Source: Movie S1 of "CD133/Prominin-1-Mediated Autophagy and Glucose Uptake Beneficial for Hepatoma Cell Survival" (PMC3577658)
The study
The authors raise or lower CD133 (Prominin-1), a five-span transmembrane protein used as a cancer stem cell marker, in human liver cancer cell lines, and test what this does to autophagy, glucose uptake and survival when glucose is low.

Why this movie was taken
To follow CD133 and an autophagy marker together in living cells. LM3 human hepatocellular carcinoma cells were transfected for 24 h with CD133-Cherry (red, reports CD133) and LC3-GFP (green; LC3 can be diffuse in the cytoplasm or punctate when on autophagosomes). The medium was then changed to starvation medium (low glucose medium in the movie caption; EBSS in the legend of the matching figure) and recording began at once. Single merged two-colour panel, Leica confocal; stated as one picture every 3 min for 60 min, although the file seems to hold more distinct images than that. No clock or scale bar is visible in the frames seen.

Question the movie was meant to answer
Where are CD133 and LC3 in the cells during starvation, and does their distribution, separately or relative to each other, change over time?

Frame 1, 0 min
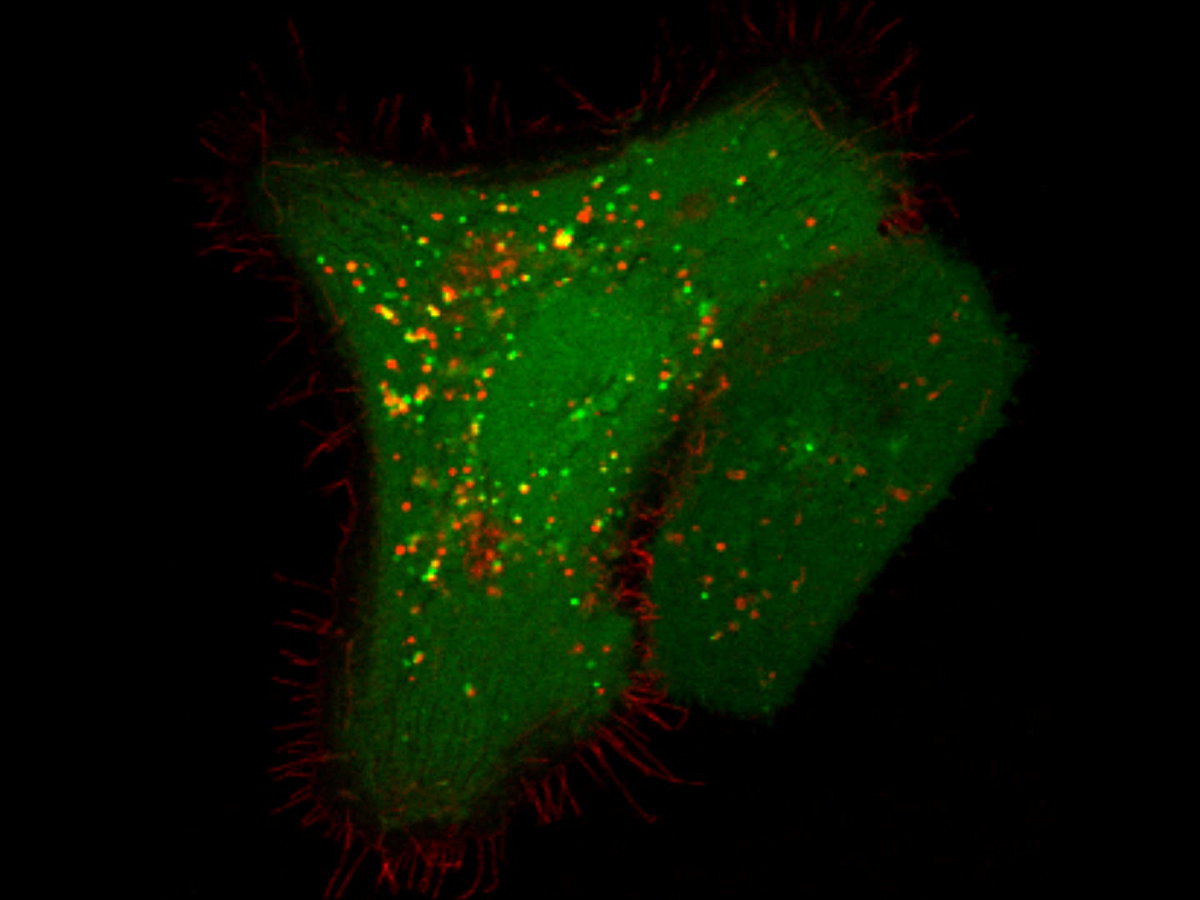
These are two touching LM3 hepatoma cells, followed from the moment their nutrients are cut. CD133 is a cholesterol-binding protein known from other work to concentrate in filopodia, microvilli and similar plasma-membrane protrusions (PMC10967083), and it can be internalised into endosomes (PMC6381095). LC3 is normally soluble; when autophagy is induced, it is coupled to lipid on forming autophagosomes, which later fuse with endosomes or lysosomes. The movie tests whether starvation redistributes either protein and whether their compartments meet.

At the start, CD133 occupies two pools in the larger cell. It lines the thin filopodia or retraction fibres around this cell and at the contact, and it also fills many cytoplasmic vesicles. Two diffuse CD133 patches beside the nucleus, with a fainter third toward the upper arm, may be Golgi or recycling membranes, or cell surface grazed by the optical section. The neighbour has CD133 vesicles but none detectable along its free edge, so any surface pool there is very small. LC3 is mostly diffuse through cytoplasm and nucleus, but the larger cell already has over a hundred LC3 puncta. About a fifth coincide with CD133 vesicles, more than chance, while most of each stand alone. The neighbour has dimmer LC3 and few puncta, so the cells differ at baseline.

Puncta this early suggest autophagy preceding the medium change, perhaps from transfection stress, though overexpressed LC3 can also aggregate. Overlap alone cannot prove shared membranes, and acidic autolysosomes could quench GFP while sparing Cherry, hiding some encounters.

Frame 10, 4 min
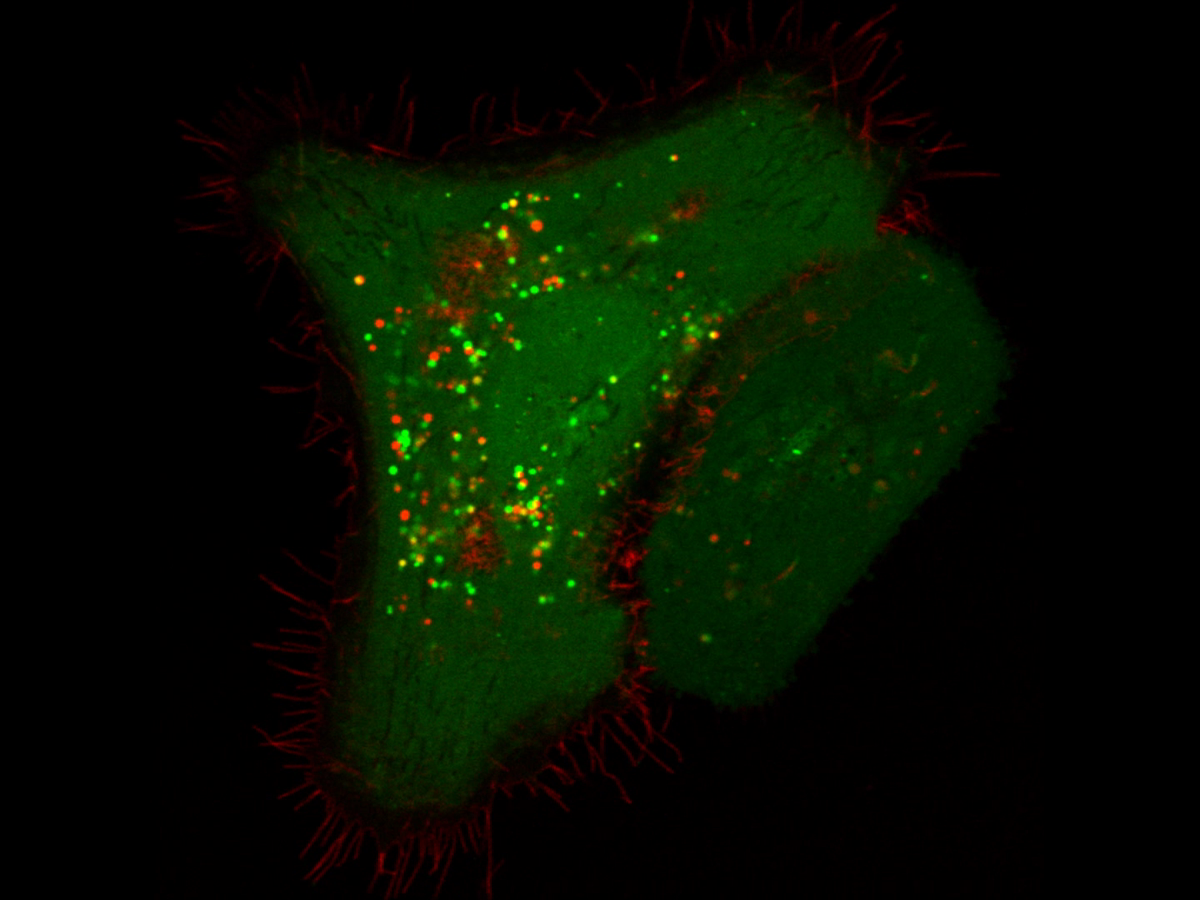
The larger cell has rearranged its vesicle traffic within one sampling step, and LC3 now stands out more as bright, round puncta. Many of these puncta lie beside the nucleus, including a new mixed LC3 and CD133 cluster near the lower CD133 patch, while the cell's outer arms hold fewer vesicles. This would fit dynein-driven transport inward; in other cells starvation gathers lysosomes and autophagosomes around the nucleus. However, the step is too coarse to follow single vesicles, and a small focus shift could also swap which ones are seen.

CD133 and LC3 have not simply converged: LC3-only and CD133-only puncta sit side by side, and several of the bright overlapping spots near the cell's outer edge are gone. Both Golgi-like CD133 patches persist, and CD133-lined protrusions have changed position but still fringe the cell, so CD133 has not left the surface. The neighbour shows fewer CD133 vesicles, some elongated like endosomal tubules, and still almost no LC3 puncta.

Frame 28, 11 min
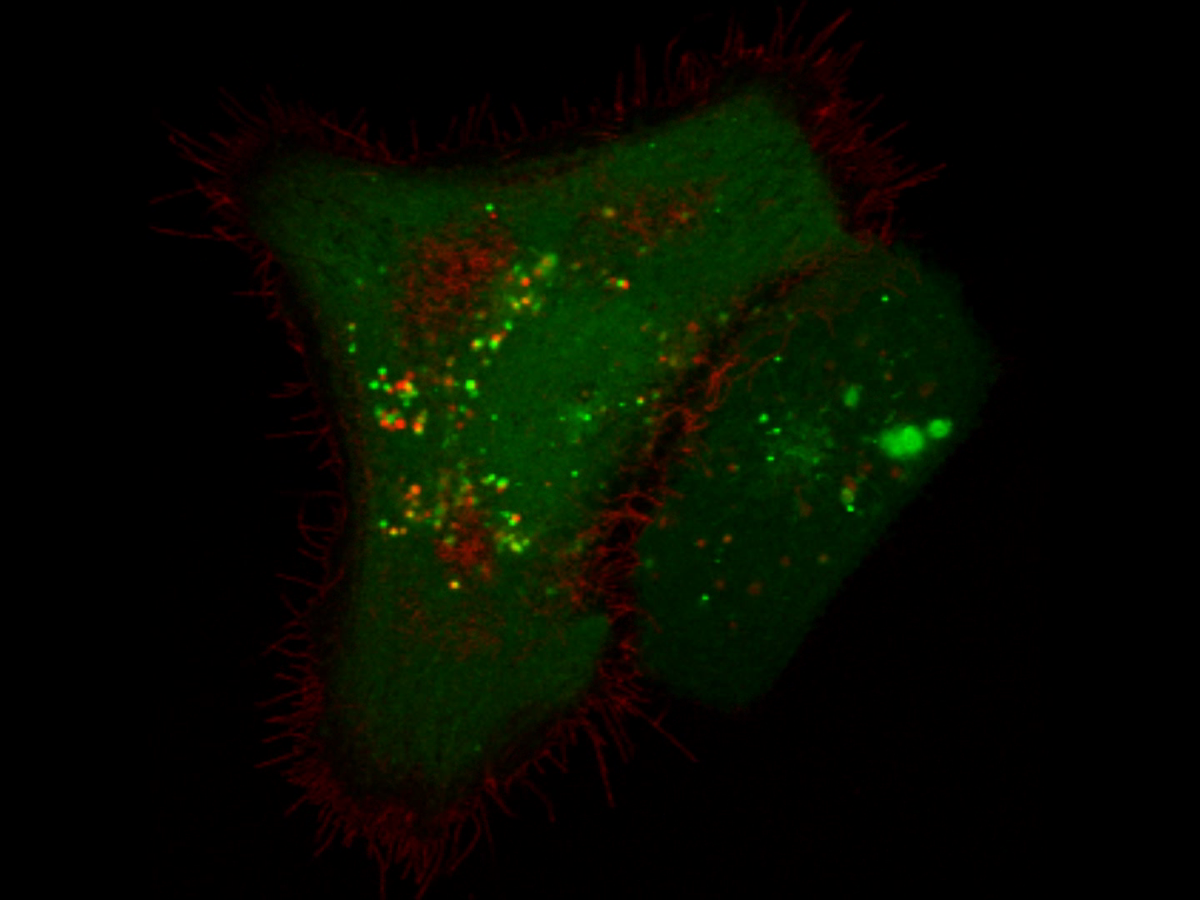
The larger cell first keeps gathering LC3 and CD133 vesicles around its nucleus: a new mixed cluster forms at the nuclear rim beside the upper CD133 patch, and the lower mixed cluster persists. By 11 min about 40% fewer LC3 puncta and a third fewer CD133 vesicles are detected than at 8 min. Many of the rest sit in groups where the two touch, as if autophagosomes were docking with CD133-bearing endosomes, yet the double-labelled share stays near a quarter. Both sets fall together, and diffuse cytoplasmic LC3 drops by almost a third in the same step, while the CD133 fringe and the broadening CD133 patches brighten. The optical plane has therefore probably moved toward the substrate, and the lost puncta need not have been degraded. The dark streaks near the cell's base, probably mitochondria that exclude LC3, also blur but do not vanish.

The neighbour, nearly free of LC3 puncta until now, abruptly shows several small ones and very large, solid-looking LC3 bodies near its outer edge. These look too big for single autophagosomes; they are probably LC3 aggregates or packed autophagic vesicles, and their soft outlines suggest that they lie partly out of the plane. They carry little visible CD133. CD133 still lines the larger cell's protrusions and the contact, so its surface pool persists.

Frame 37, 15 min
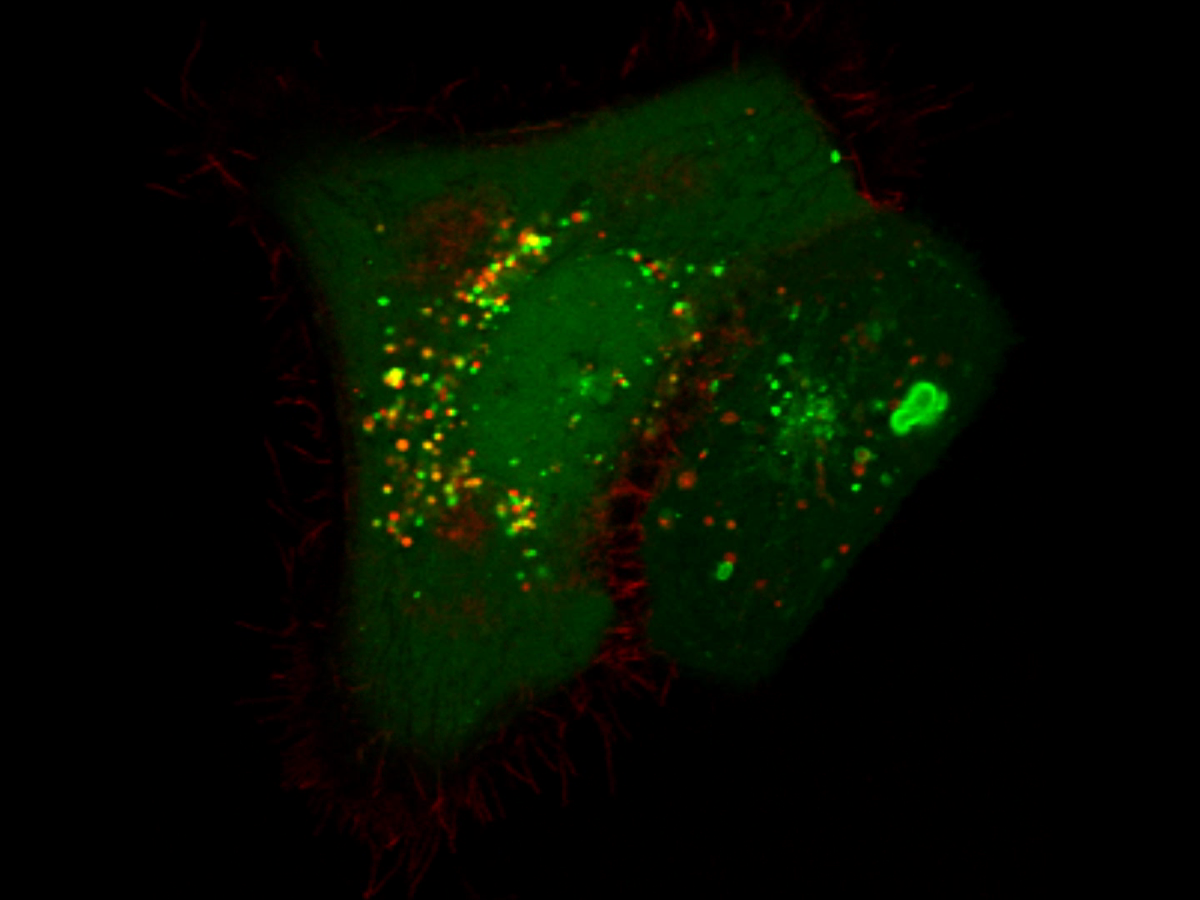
Around the larger cell's nucleus, LC3 and CD133 vesicles now crowd together on both the nuclear flank and the contact-facing side, all within one sampling step. Detected vesicles rise by about a quarter, and the share carrying both markers rises from about a quarter to nearly two fifths, while others sit as touching LC3 and CD133 pairs. This would fit autophagosomes meeting CD133-bearing endosomes to form amphisomes, but a dimmer CD133 fringe, fainter CD133 patches and a crisper nucleus suggest a higher optical plane, which would also reveal more vesicles. The dark streaks are sharp again at this level, so they are unlikely to be basal stress fibres; LC3-excluding mitochondria are the better reading.

In the neighbour, LC3 puncta cluster densely in one spot, perhaps at the microtubule-organising centre. CD133 vesicles are more numerous but mostly separate, and one CD133 tubule reaches outward beside this LC3 centre. The large LC3 body now has a bright rim and darker interior, making a solid aggregate less likely; LC3 probably coats a swollen, lobed vacuole or autophagic compartment. Whether two bodies fused is unresolved. CD133 remains on the larger cell's protrusions and at the cell contact.

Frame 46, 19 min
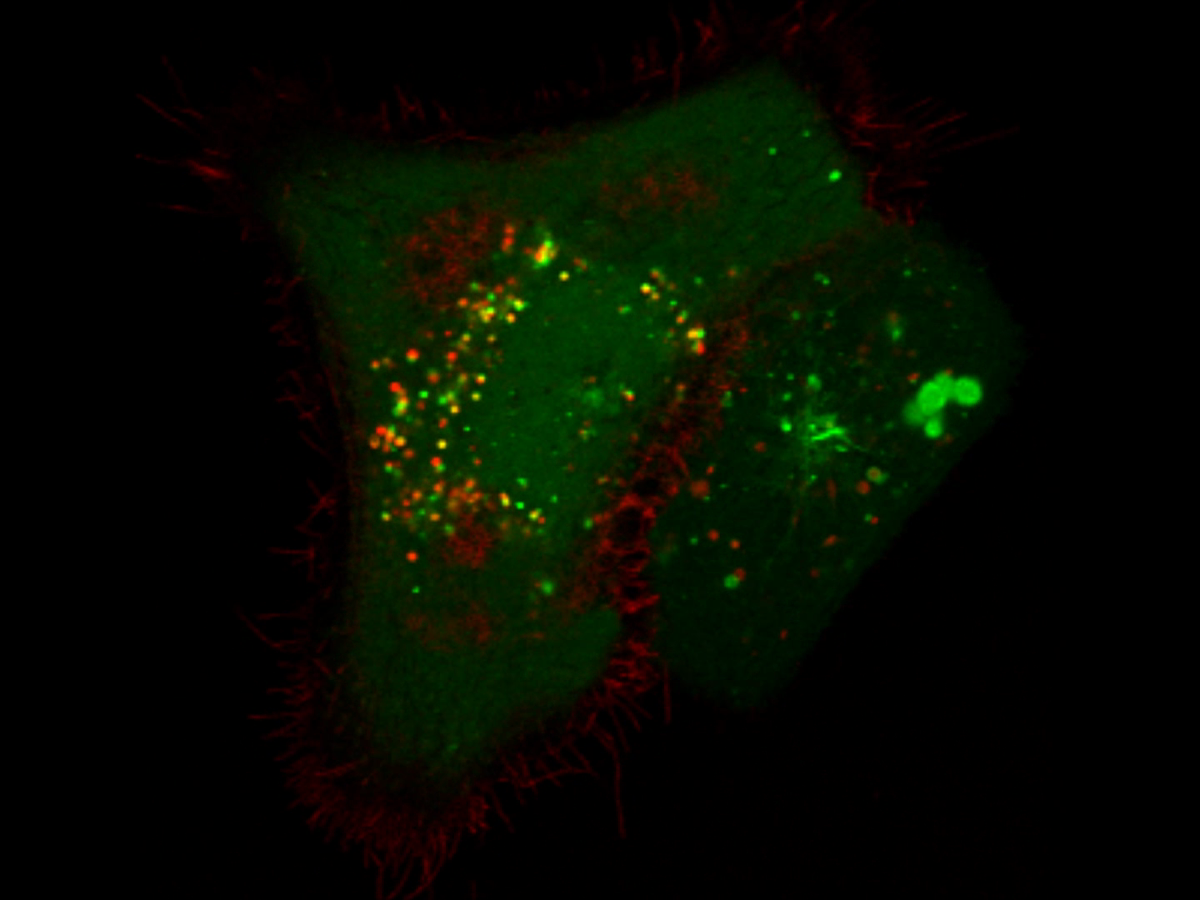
LC3 and CD133 vesicles stay closely associated around the larger cell's nucleus, but their groups loosen: the tight row at the upper nuclear rim and the lower mixed cluster break into smaller groups. Double-labelled puncta and touching pairs persist beside single-labelled ones, which fits ongoing contact between autophagosomes and CD133-bearing endosomes but does not prove fusion. A few LC3 puncta without CD133 stand apart in the arm that reaches over the neighbour.

The CD133 fringe looks denser as the nuclear outline softens, so a lower optical plane, rather than new delivery to the surface, could explain it. Several separate, mesh-like CD133 patches strengthen at the same time, making grazed plasma membrane a serious alternative to the earlier Golgi reading.

In the neighbour, clustered LC3 puncta give way to short rods and a few fine threads radiating from one spot. These may be LC3-bearing tubules or LC3 along microtubules near the organising centre. Short CD133 tubules lie beside them, mostly without LC3. The large LC3 body now appears as several rounded, more filled lobes, either a rearranged compartment or another slice through it; CD133 vesicles remain mostly separate.

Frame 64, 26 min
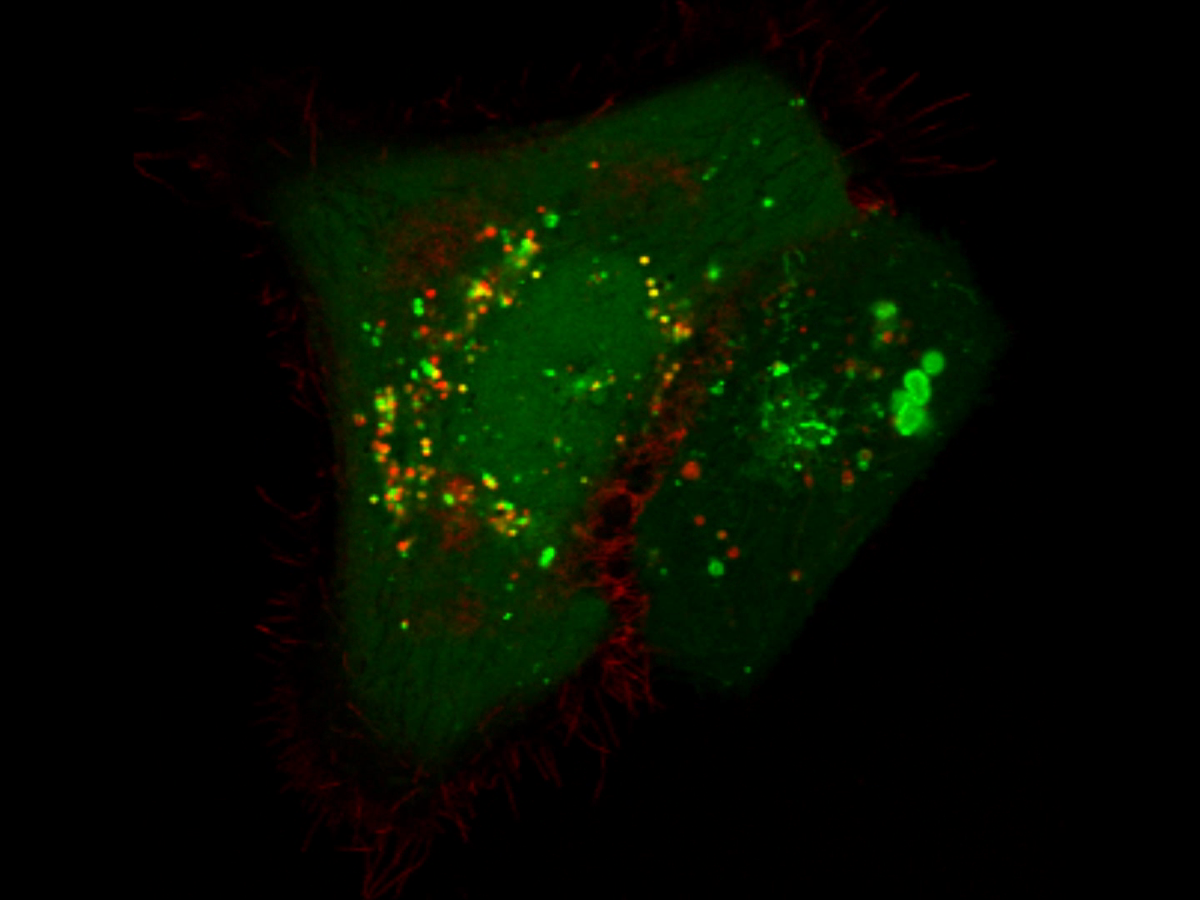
The neighbour extends its LC3 rods into long, curved, apparently branched tubules by 22 min; by 26 min the long ones are gone, leaving short curved pieces and faint threads around the same centre and a beaded row of LC3 puncta near the former path of one tubule. Their bends, and this change to beads, favour membrane tubules over LC3 simply decorating microtubules. Motors probably pull them out before they break up, though a focus change could hide intact tubules. They resemble autophagic lysosome reformation, but that tubulation was seen after 8 h of starvation in NRK cells and its products carry LAMP1 (PMC6697732), so 22 min is early for it. At 22 min a separate, branched spray of CD133 tubules leaves the same region with little LC3, and by 26 min only a CD133 vesicle with a thin trailing thread remains. The two markers therefore form tubules side by side, mostly on different membranes.

The neighbour's large LC3 body again shows bright rims around darker interiors, now in a chain of lobes, supporting LC3-coated vacuoles over solid aggregates.

In the larger cell, LC3 and CD133 remain closely paired around the nucleus, with a new row of double-labelled puncta on its contact-facing side. CD133 still marks its protrusions and the contact, so mixing continues without loss of the surface pool.

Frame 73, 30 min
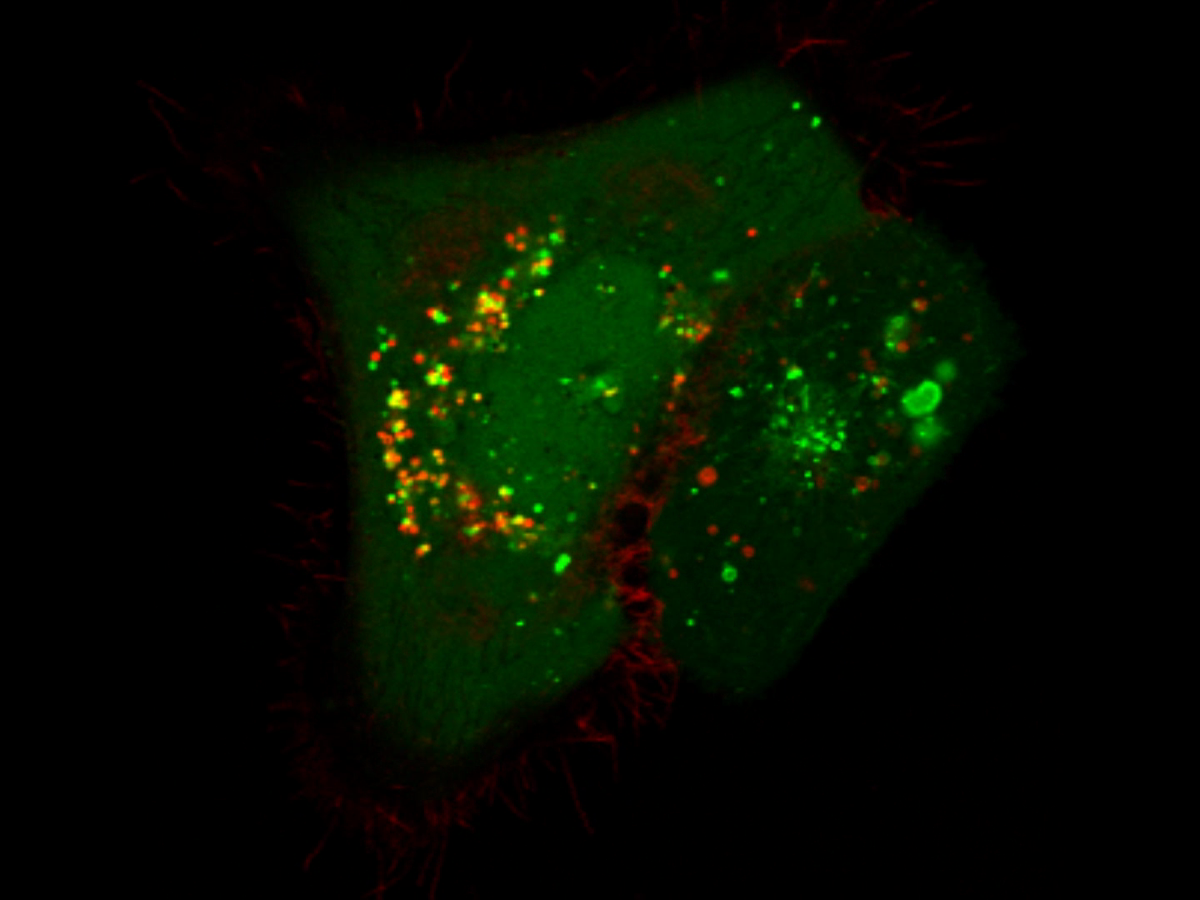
The larger cell keeps its LC3 and CD133 vesicles together around the nucleus, now in tighter knots along the side away from the neighbour. The balance within the lower groups leans toward CD133, as expected if some mixed compartments are becoming acidic autolysosomes, where GFP fades before Cherry; vesicle movement or focus could do the same. Pairing is not permanent at any one site: the row of double-labelled puncta on the contact-facing side has given way to a loose group of mostly separate LC3 and CD133 spots.

In the neighbour, the short curved LC3 pieces are replaced by many round puncta around the same centre, supporting tubule fragmentation, although tubules leaving the plane remain possible. One large LC3 body keeps a bright rim while adjoining lobes blur, probably out of focus. More CD133 vesicles lie near these bodies, but most remain distinct. CD133 persists on the shifting protrusions and cell contact.

